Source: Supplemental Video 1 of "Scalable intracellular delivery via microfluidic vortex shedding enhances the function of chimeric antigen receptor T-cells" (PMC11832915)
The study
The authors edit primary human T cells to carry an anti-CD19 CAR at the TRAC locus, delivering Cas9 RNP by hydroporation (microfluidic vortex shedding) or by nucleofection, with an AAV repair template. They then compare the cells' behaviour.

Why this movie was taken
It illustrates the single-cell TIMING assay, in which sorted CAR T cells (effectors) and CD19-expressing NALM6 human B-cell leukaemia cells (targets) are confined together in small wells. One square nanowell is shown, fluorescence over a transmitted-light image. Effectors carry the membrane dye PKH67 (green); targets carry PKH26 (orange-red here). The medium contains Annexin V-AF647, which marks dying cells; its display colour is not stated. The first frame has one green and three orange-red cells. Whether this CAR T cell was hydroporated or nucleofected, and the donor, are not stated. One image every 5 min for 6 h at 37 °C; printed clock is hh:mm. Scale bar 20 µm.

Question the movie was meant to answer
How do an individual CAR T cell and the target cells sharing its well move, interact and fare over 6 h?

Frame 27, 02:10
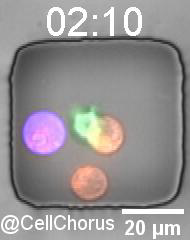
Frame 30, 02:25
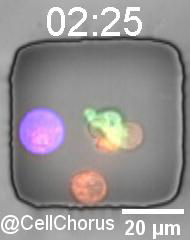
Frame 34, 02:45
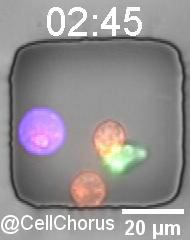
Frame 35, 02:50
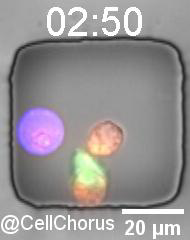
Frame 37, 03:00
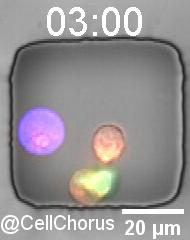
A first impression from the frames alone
Delayed death: a target looks spared, recovers its shape and size, then dies over an hour after release. Seen: this target bulges at 02:25–02:30, rounds up by 02:35, is largely released at 02:50 and regains about 12 µm width. It shows only a faint Annexin V edge patch at 04:00 and is ringed by 04:20, while the T cell is attached elsewhere. Known: perforin damage can be repaired and sublethal hits can add up. Inference: the lethal commitment may have been made during the earlier contact and run its course without the killer. Scoring death only during contact would then miss this kill or assign it wrongly. Unrelated death is the main alternative, since the well has no target-only control.

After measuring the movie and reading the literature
Leukaemia cell dies after its killer leaves
In one well, an engineered T cell grips a leukaemia cell for about 40 minutes and lets go, and that cell, visibly altered from then on, clearly shows the death marker about an hour later while the T cell is busy with another target.

The tests that would settle the cause cannot be run: no reporter of granzyme, caspase or calcium, no target-only well, and no target left untouched after 02:50. What follows rests on one of the three targets, in one well.

A killer T cell need not stay to see its target die. Here one CAR T cell is pressed against the second leukaemia cell (T2) from 02:10 to 02:45, squeezing it into a bulge at 02:25–02:30. By 02:50 it is on the third target (T3), though T2 stays drawn towards it until about 03:00. T2 then stands apart. Annexin V is clear at 04:00 and strong at 04:25; the most sensitive measure, raw blue, starts to rise at 03:30. The delay after release is thus 25–70 min. The other two targets became Annexin-positive with the T cell touching them.

The first reader is right about the order, but 'recovers' is too strong. Diameter falls to 10.7 um and returns to about 12 um, against 12.1 +/- 0.6 um before. The interior does not return: a dark rim at 02:50 gives way to a bright crescent by 03:20–03:25 that stays. The brightness number agrees (60 against 30) but is weak evidence: it was already rising before the contact and does not mark the dead first cell, which reads 42–50.

The best reading is that T2 was injured in the long contact and died afterwards, about 75% likely. The best rival is more than one hit. The T cell had brushed T2 at 00:15 and 01:10 and comes within 0.8–2 um from 03:30, when blue starts to rise. The crescent is visible before that, and no renewed overlap is seen, but frames are 5 min apart. Unrelated death is unlikely, since the visible change starts at the contact, yet T3 is no control once it is itself held at 02:50. Commitment during contact is inferred, and mechanism untested.

The source paper already claims this kill. Its legend calls this hydroporated cell a serial killer of all three targets, with an hourly montage of the well, and its tDeath runs from synapse formation, separate from synapse duration. The worry about missed scoring does not apply. I found no discussion of release before death. An earlier CD19 CAR T study with the same assay states it for all killers: contact is shorter than time to death, so detachment precedes apoptosis.

The event is real and illustrates a published rule. What is left is a hint from one cell that a transmitted-light crescent appears before Annexin V, which archived TIMING wells could test blind to outcome.

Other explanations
1. More than one hit: earlier touches (00:15, 01:10) or short contacts from 03:30 contributed (about 15%). For: gaps 0.8–2 um, and raw blue starts to rise at about 03:30, the time of the first near approach. Against: crescent already visible at 03:20–03:25; no overlap seen. Additive hits are documented, in solid tumour cells.
2. Unrelated death, or dye/light damage (about 5%). For: no target-only well; no untouched target after 02:50. Against: visible change starts at the contact; all 3 of 3 targets died only after a sustained contact.
3. Bystander death from soluble factors or dead T1 (about 3%). Against: T3 shared the medium and stayed Annexin-negative until 04:50, later than T2. Weak, since T3 was itself under attack.
4. Display or focus artefact (about 2%). Against: dead T1 is stable at 42–50 over 02:50–03:55; T2 ends swollen and Annexin-positive.
Granule and death-receptor killing cannot be told apart.

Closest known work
Nearest, opened: PMC9433104. CD19 CAR T cells in TIMING; tContact (cumulative conjugation from first contact to target death) was significantly lower than tDeath for all killer cells, single and serial, 'demonstrating that T cell detachment preceded tumor cell apoptosis'. Same assay and phenomenon, as a population result. Differs: infusion products against other tumour cells; in the passages read, no account of how the target looks between release and death. What is left as new is only that look, in one cell.
PMC11721525 (opened): TIMING with CD28 and 4-1BB CARs; contact, death and detachment timed separately. Differs: compares costimulation domains.
PMC8410835 (opened): sublethal perforin hits add up (damage half-life 56.7 min); lag from binding to death 1.8 +/- 1.5 h in its model, against <5–25 min quoted for leukocyte targets. Differs: several CTL, solid tumour targets.
PMC6092488 (opened): NK granzyme and caspase reporters; caspase-3 about 6 min after granzyme B. No release delay read there.
PMC4288473 (opened): CD19 CAR T serial killers in TIMING; effector fate.
PMC7386628 (keyword search only, no match): by title, delayed-onset killing by multiple hits.
Prager 2019 on NK serial killing: seen only as a citation, not read.

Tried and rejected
First mask segmentation merged T2 with neighbours and included halo; replaced by edge fitting. First script failed on a missing module. Fits during overlap (T2 frames 27–33; T1 01:05–01:15; T3 frames 57–61) are unreliable and not used for size; their brightness ranges are contaminated by the T cell.
Corrected on re-check: T3 cannot serve as untouched control after 02:50; T1 contact starts at 01:05, not 01:10; T2 was briefly touched earlier; Annexin onset may be as early as 03:30, so the earlier '60–80 min after release' is withdrawn; the texture measure fails on dead T1, so 'doubled contrast' is not offered as a death mark.
Set aside: later kills being slower (T1 about 15 min from contact to Annexin, T2 80–110, T3 about 125): three cells, cause unknown. T3's slow death under near-continuous contact shows that delay is not peculiar to early release.
Rejected: that scoring would miss this kill; the paper counts it and tDeath runs from synapse formation.

